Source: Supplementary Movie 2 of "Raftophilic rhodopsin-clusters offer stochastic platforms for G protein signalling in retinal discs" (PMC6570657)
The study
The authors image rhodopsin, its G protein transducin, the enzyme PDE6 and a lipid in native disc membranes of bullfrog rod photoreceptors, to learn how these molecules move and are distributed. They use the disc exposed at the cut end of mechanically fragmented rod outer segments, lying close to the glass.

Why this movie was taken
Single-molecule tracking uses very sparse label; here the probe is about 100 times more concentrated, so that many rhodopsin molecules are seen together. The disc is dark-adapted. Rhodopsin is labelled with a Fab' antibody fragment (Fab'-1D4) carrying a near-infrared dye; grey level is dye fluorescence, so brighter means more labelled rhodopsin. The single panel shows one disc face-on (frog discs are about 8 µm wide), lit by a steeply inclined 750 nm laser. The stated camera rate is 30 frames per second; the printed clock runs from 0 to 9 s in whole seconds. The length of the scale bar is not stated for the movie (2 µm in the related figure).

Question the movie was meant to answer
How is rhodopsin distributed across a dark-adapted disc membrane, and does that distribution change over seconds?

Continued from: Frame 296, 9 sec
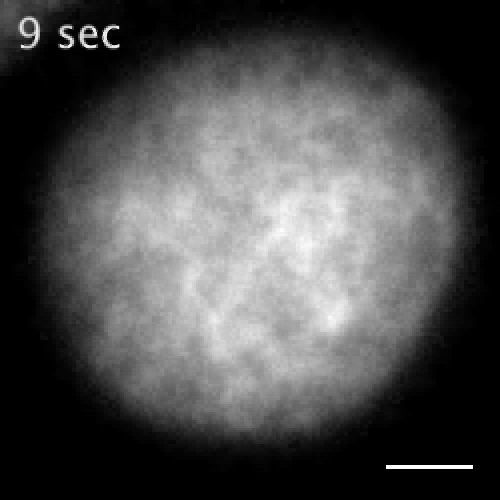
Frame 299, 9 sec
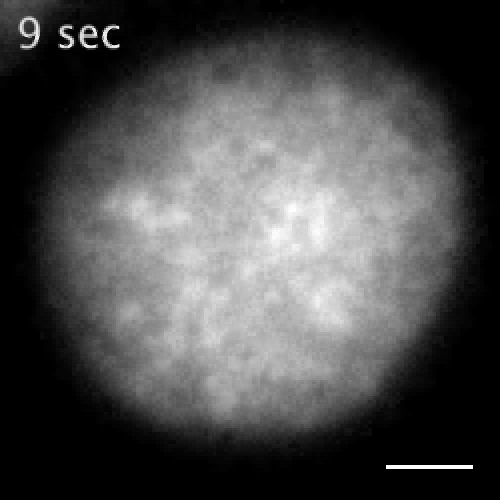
Rhodopsin's broader enrichments survive this last tenth of a second, while their fine structure changes. The branched band loses its arm below the centre, where labelled receptor passes through a small spot and a diffuse patch before ending as scattered spots. Its two other parts, beside the centre and lower on the scale-bar side, stay enriched: the first brightens as an oblique streak, then divides into several spots; the second wanders only slightly. Opposite, a faint area strengthens over the final two frames into a patch almost 2 µm long if the bar is 2 µm.

A receptor should diffuse roughly 0.45 µm in this time, so lateral diffusion can sustain the micrometre-wide sites without binding; spots changing between single frames probably also include blinking or noise. At 9 s the dark-adapted disc is still mottled and neither evening out nor settling. Weak rhodopsin association remains plausible, but these frames alone cannot separate it from random crowding of labelled receptors.

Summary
Rhodopsin diffuses laterally in the disc membrane. After absorbing light it activates transducin molecules it meets there, so receptor arrangement could affect signalling. In this dark-adapted disc, labelled rhodopsin covers the whole face from 0 to 9 s, more strongly in the interior than at the margin. Within that gradient, receptor signal forms irregular patches, roughly 0.5 to 2 µm across if the bar is 2 µm, which reshape, split and disperse while new ones form. How long a pattern lasts depends on its size: features repeating every micrometre decay within about 0.1 s, those repeating every 2 to 3 µm over about 0.3 to 0.5 s. This scaling with the square of size is the signature of diffusion and gives a coefficient of about 0.3 µm² per second, near the classical 0.5 (PMC2736152). Between single frames, blinking, noise and compression add flicker. The membrane passes through nearly even states near 1, 2 and 4 s, but coarse clusters return each time. The clearest lasting enrichment, beside the centre around 7 s, persists for about 1 s in changing shapes before fragmenting near 8 s. The disc dims by roughly 12% over the movie, probably through photobleaching.

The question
Labelled rhodopsin is unevenly distributed, and its fine pattern changes within a second without settling. The frames at 0, 2, 4, 7 and 9 s each show a different set of patches within a lasting interior-to-margin gradient. The movie answers the descriptive question: heterogeneity and turnover are clear, and rigid, micrometre-sized rafts that last for seconds are not seen. It does not show why rhodopsin clusters. Freely diffusing receptors that crowd by chance, with the same pattern strength and this coefficient, would hold sites enriched for as long as seen here, so patch lifetimes alone give no evidence of association; small, weakly bound clusters that themselves diffuse remain possible. The gradient is hard to interpret: the scale-bar side started about 16% brighter than the opposite side and the difference nearly vanished by 4 s, too fast for diffusion across the disc, so tilt, focus or illumination contributes. Saturation, worst at 0 s, hides true density. One dark-adapted disc also cannot show whether light changes the pattern.

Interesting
1. Rhodopsin enrichment returns to similar places seconds apart, beside the centre and midway to the margin opposite the scale bar. Averages of successive quarters of the movie share a weak common pattern, about 5% high and low, that diffusion alone would not preserve. Confidence that it is fixed is moderate; confidence in its cause is low, because fixed illumination or membrane curvature could do the same as preferred membrane sites. A uniform membrane dye, and rotating the disc under the beam, would test this.

2. A compact dim spot about half a micrometre wide sits just inside the upper margin throughout, 8 to 23% darker than the margin beside it, with a fainter one on the margin opposite the scale bar. Confidence that the first is fixed is high. It may be an incisure, of which frog rods have up to about 20, or the place where the ciliary axoneme lies next to the disc (PMC10361718); confidence in either is low. A membrane dye, a peripherin-2 or tubulin label, or electron microscopy of the same disc would test this.

3. Coarse clusters re-form after nearly even states. Confidence that this occurs is high; that it needs self-association or lipid preference, low. Varying the label fraction (chance crowding should weaken as more receptors are labelled), tracking two-colour rhodopsin and altering membrane cholesterol could separate these. Atomic force microscopy finds rhodopsin nanodomains in frog discs (PMC4619631), but as scattered nanoscale domains, below what this movie resolves.

